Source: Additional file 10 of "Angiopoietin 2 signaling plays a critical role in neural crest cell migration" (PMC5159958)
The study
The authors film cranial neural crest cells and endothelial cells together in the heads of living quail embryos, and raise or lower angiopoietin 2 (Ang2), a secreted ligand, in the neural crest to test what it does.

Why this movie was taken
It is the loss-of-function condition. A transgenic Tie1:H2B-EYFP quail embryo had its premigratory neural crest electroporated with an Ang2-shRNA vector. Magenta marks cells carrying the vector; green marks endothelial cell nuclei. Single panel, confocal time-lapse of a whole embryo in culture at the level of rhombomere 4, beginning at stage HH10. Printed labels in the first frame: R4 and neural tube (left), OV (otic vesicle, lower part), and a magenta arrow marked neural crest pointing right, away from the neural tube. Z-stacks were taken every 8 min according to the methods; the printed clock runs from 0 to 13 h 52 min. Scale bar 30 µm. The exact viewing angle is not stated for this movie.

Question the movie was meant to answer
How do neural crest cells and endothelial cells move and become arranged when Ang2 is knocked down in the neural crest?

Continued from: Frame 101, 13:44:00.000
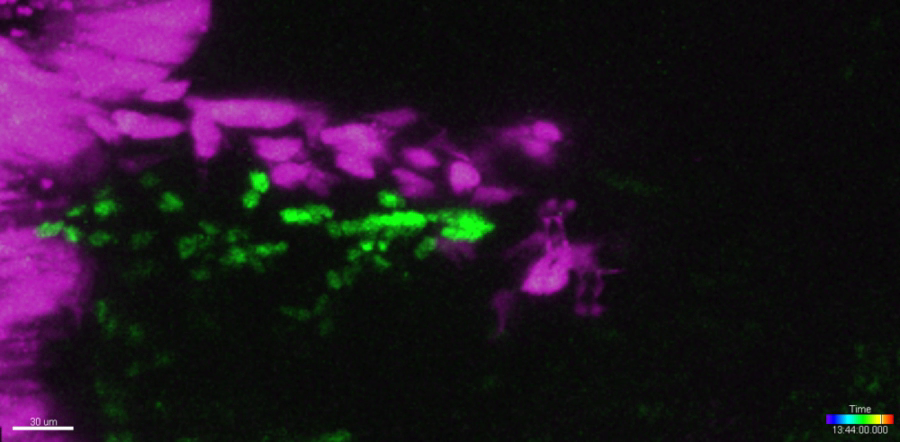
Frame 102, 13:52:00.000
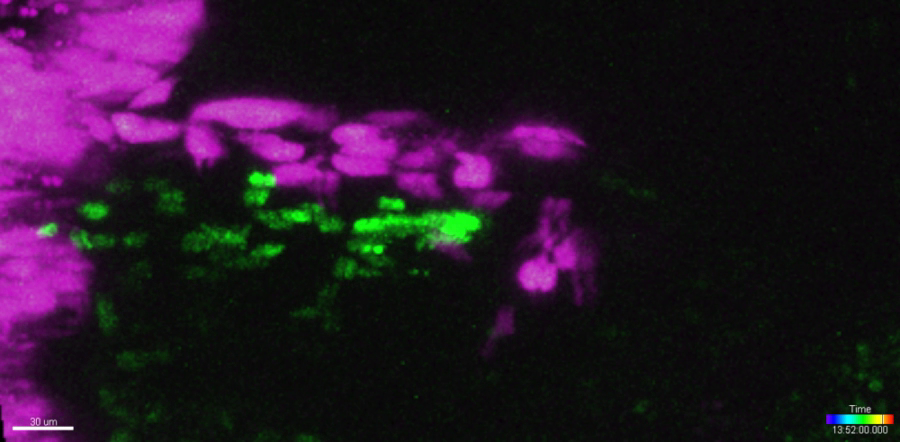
The former leader's group is changing shape rather than migrating. Over 8 min, its processes look shorter and fewer, and the single mass resolved into a round body and a smaller neighbour, still linked by thin strands. Retraction is possible, but the doubled outlines caused by movement during scanning persist and changed their spacing, so the change in branching cannot be taken literally. A faint treated body on the otic side, reached by a trailing process from the group at 13:44, now lies about 10 µm farther away and apparently detached: possibly a cell leaving the group, or a fragment.

In the stream, cells at the outer front and near r4 look longer along the axis of the blur, so neither the apparent 5–8 µm advance of the front nor the finger-like processes facing the endothelium is secure evidence of renewed migration.

The endothelial cord's tip lies about 5 µm farther back and stays crowded, while its file is separated from the rear nuclei by a clear gap. The paired small H2B-EYFP spots changed spacing along with the other doubled shapes, which says nothing about division; a condensed, dying nucleus remains plausible.

By the end, treated crest forms a stream flanking and partly passing a cord that keeps remodelling. Whether reduced Ang2 caused this arrangement cannot be told from this embryo alone.

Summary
Neural crest cells leave the hindbrain and crawl through head mesenchyme, while mesoderm-derived endothelial cells migrate and assemble into vessels in the same space. At 0:00 Ang2-shRNA cells were almost all in the neural tube and Tie1-positive nuclei were scattered. The first treated cell had separated from r4 by 0:56. Followers made a small stream by 4:24. The film then skips from 6:08 to 8:16, when the stream was already broad, with cells repeatedly stretching, pausing and repolarising. An endothelial patch, probably at the dorsal aorta, brightened near the otic level from 3:20, had become a branched cord by 8:16 and climbed obliquely toward the stream by 9:04. The cord's outer tip reached farthest at 10:32, then drew back about 25 µm by the end while its nuclei rearranged: the cord broke behind its head (10:56), reconnected (11:28), stretched into a file (12:08) and thickened (12:32). Most treated crest stayed along one flank; some passed beyond the tip from about 11:04. By 13:52 the file had again parted from its rear nuclei, while crest cells still crowded the r4 margin.

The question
This movie answers it partly. With Ang2 knocked down in the crest, treated cells still emigrated, followed one another and moved outward, and endothelial cells still formed a cord. The two populations ended largely side by side: crest occupied the flank away from the otic level, with a few cells overlapping the cord or lying beyond its tip (10:16, 11:28, 13:52). The well-labelled stream front advanced nearly 50 µm between 10:16 and 11:20, then stalled; the faintest front fell back after about 11:36, though cells could have changed depth. The side-by-side arrangement alone is not a defect: in the study's companion embryos without the vector, an endothelial file also lies along the otic side of the r4 stream. There, however, the file lengthened roughly 90 µm from the aorta region toward the neural tube within about three hours, whereas here the outer end advanced outward and then withdrew, with many scattered nuclei between cord and tube. In the Ang2-overexpressing movie, the authors mark an early sprout before the crest has passed the aorta. These are single embryos at different stages, so whether knockdown caused the difference remains open. The label shows vector delivery, not Ang2 loss, and untreated crest is invisible.

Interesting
1. The cord rearranges repeatedly and its outer tip retreats after 10:32. Its nuclei alternate between crowded heads and files, which could mean an unstable sprout or normal remodelling. I am confident of the behaviour up to about 13:12, not its cause; later elongation is partly movement blur. A membrane reporter, nuclear tracking and stage-matched controls would test it.

2. Treated crest slides along the cord and seldom appears to cross it; one cell reached its edge, moved outward and shortened (11:52–12:08), and another sent a process around its tip (11:12). Endothelium may act as a boundary or guide. Confidence is moderate because depth is uncertain. Three-dimensional tracking and local endothelial ablation would test this.

3. The cell the authors mark as isolated, ahead of the stream at 8:16, did not keep going: it crawled about 27 µm back toward the tube (9:44–10:00), turned outward again and later met other crest (13:12). It may lack directional cues or neighbours. Confidence in the reversal is high, low for its cause. Its branched, beaded look after 13:20 is unreliable because shapes were doubled by movement during scanning. Faster imaging and experimentally isolated control cells would help.

